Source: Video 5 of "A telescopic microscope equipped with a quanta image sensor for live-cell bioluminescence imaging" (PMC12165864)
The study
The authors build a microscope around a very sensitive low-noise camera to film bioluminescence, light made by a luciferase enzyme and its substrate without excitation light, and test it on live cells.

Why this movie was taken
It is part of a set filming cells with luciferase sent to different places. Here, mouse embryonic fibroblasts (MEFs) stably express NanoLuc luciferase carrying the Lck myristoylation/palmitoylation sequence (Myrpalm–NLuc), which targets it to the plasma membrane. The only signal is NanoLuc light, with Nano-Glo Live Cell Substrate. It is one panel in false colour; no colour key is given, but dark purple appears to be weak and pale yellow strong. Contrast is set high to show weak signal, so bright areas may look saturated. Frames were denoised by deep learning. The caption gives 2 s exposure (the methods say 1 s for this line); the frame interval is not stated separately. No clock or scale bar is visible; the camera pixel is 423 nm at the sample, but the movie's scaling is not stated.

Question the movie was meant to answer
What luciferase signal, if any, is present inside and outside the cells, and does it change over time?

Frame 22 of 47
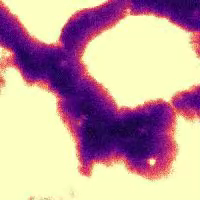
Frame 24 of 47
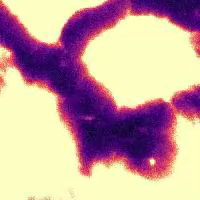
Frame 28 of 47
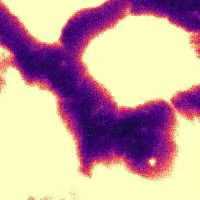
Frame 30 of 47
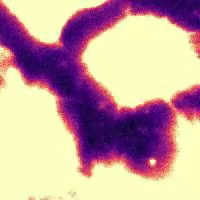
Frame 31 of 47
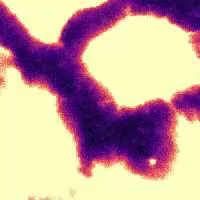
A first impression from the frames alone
A NanoLuc-bearing particle crosses open space from one fibroblast's margin to another's. Seen: one weak luminous feature leaves the graded edge of one cell. It appears farther across the gap in successive unique frames on a nearly straight heading, then reaches the oval cell's edge, while the stationary spots do not drift. Known: Lck-type acylation anchors NanoLuc to membrane, and substrate and oxygen are needed for light, so the object probably is membrane carrying active enzyme. Inference: this may be cell-to-cell movement of a vesicle or membrane fragment, driven by a local current, a moving tether or an unseen membrane bridge. The continuous heading is unlike simple free diffusion and, if exposures are continuous, seems too fast for actin retrograde flow. It is the strongest candidate for intercellular transfer here, but it is a single event.

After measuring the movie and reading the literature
The paper's own loose vesicle crosses a gap
One glowing particle leaves the glare of one cell, loiters, then moves fairly straight across a gap to the glare of another, but it is the same loose vesicle the authors already tracked and plotted, and the movie shows neither its release, nor docking, nor a bridge.

First, what the evidence does not give. One particle made one crossing, in the only Myrpalm movie of this kind. Its release and any docking are hidden by saturated glare. A search for a spot left at the second cell found none by frame 40. A shared-flow test was impossible: the only two long mobile tracks in the field are this same particle. Cause is therefore untested.

What is seen: the particle stands well above noise in most of frames 5 to 34 while a bright attached spot stays within 0.4 pixel. The first reader started too late. It appears at the left cell's glare by frame 5, loops into the gap, turns back and dwells until frame 21. Only then does it run fairly straight to the second glare margin: 36 pixels net over 37 of path, against a tangled 0.33 ratio before. A cruder independent tracker gives 0.91.

Is the run more than chance? The frames are smoothed in time. Noise matches a three-frame running mean, and the denoiser was trained on seven-frame averages. Such smoothing straightens a random walk. Simulated diffusion gives p of about 0.002 with three-frame averaging but up to 0.13 with seven. The overall spread fits a free particle a few tenths of a micrometre in radius; a true one-micrometre radius would not fit. Weak flow is possible, since substrate was added within five minutes of imaging, but two things count against it: the earlier backward loop, and, in the CD63 field, a short track running opposite to the Video 6 particle at the same time.

No bridge comparable with Video 8's nanotube lies along the path: a weak broad rise of 4-5 grey levels, against about 25 in the control. That weak rise is not fully explained, and an unlabelled bridge would be invisible.

The paper already contains this event. It names Video 5, gives the particle's size and speed, and plots its trace in Extended Data Fig. 8d. The trace overlays mine to 0.66 pixel after fitting scale and shift. The authors call it a diffusing vesicle, stop before the second margin and do not mention the straight leg. My step size gives their speed only at a 1 s interval, though they say 2 s. The nearest independent paper filmed exchange and uptake with palmitoylated reporters.

I commit to a loose vesicle moving in the medium: ordinary, already reported, one event, low interest. Raw frames with true times and inert beads would decide between diffusion, flow and tether.

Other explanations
1. Transport along an unseen tether or thin bridge: about 6%. For: straight heading, earlier dwell. Against: the across-path profile has only a weak broad rise of about 4-5 grey levels, present also in frames without the particle and compatible with glare between two cells; the nanotube control (Video 8) gives about 25 levels in the same measurement, and its cargo takes minutes. The weak rise is not fully explained, and a bridge without NanoLuc would be invisible.
2. Active crawling fragment or motile large vesicle: about 3%. Against: about 1 um/s is too fast for crawling (established knowledge).
3. Separate spots flickering along a line, or a denoising product: about 3%. Against: intermediate positions, continuous summed signal of about 2,400-3,500 in frames 23-34, and the published raw snapshot.
4. Whole-field or stage drift: about 1%; attached spots did not move with it.
5. Genuine transfer with docking or uptake (could overlap any of the above): not shown; about 2% on this evidence, as signal at the margin is back to baseline by frame 40.

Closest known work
PMC12165864 (source, opened): same particle, same movie, plotted and called a diffusing EV. Left over as new: only the final approach to the second margin and the straightness of the last leg, one event.
PMC4435621 (opened): nearest independent paper; palmitoylated fluorescent reporters, live EV exchange, attachment and uptake, and a roughly 4 um vesicle-like object near recipient cells called debris or oncosome. Same reporter logic and stronger evidence of transfer; fluorescence rather than luciferase.
PMC6084373 (opened in part): NanoLuc-CD63 vesicles seen by bioluminescence microscopy; the passages read describe no single crossing.
PMC11903687 (opened in part): single small-EV tracking on recipient cells with uptake.
PMC11526431 (abstract only): EV mobility and matrix binding.
PMC12540046 (abstract only): motile large vesicles; a lead, not a test.

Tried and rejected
Inverting the false colour with inferno or magma failed (mean misfit 27 and 11), so luminance was used as a monotone proxy. Stage drift rejected. Tether search with nanotube control found no comparable ridge. Docked remnant sought and not found after frame 39. Shared-flow test: not possible here, as both mobile tracks are the same particle; in the NLuc-CD63 field it went against uniform flow. A mirrored fit of the published trace collapsed to zero scale and was discarded. Positions in frames 5-9 near glare are unreliable; the 13.6 px jump between frames 7 and 9 may be partly background. Video 6 tracking has mislinks around frames 54-63. The linker's 27 "mobile" tracks in Video 7 were not used: most have low straightness, consistent with jumps between neighbouring puncta.

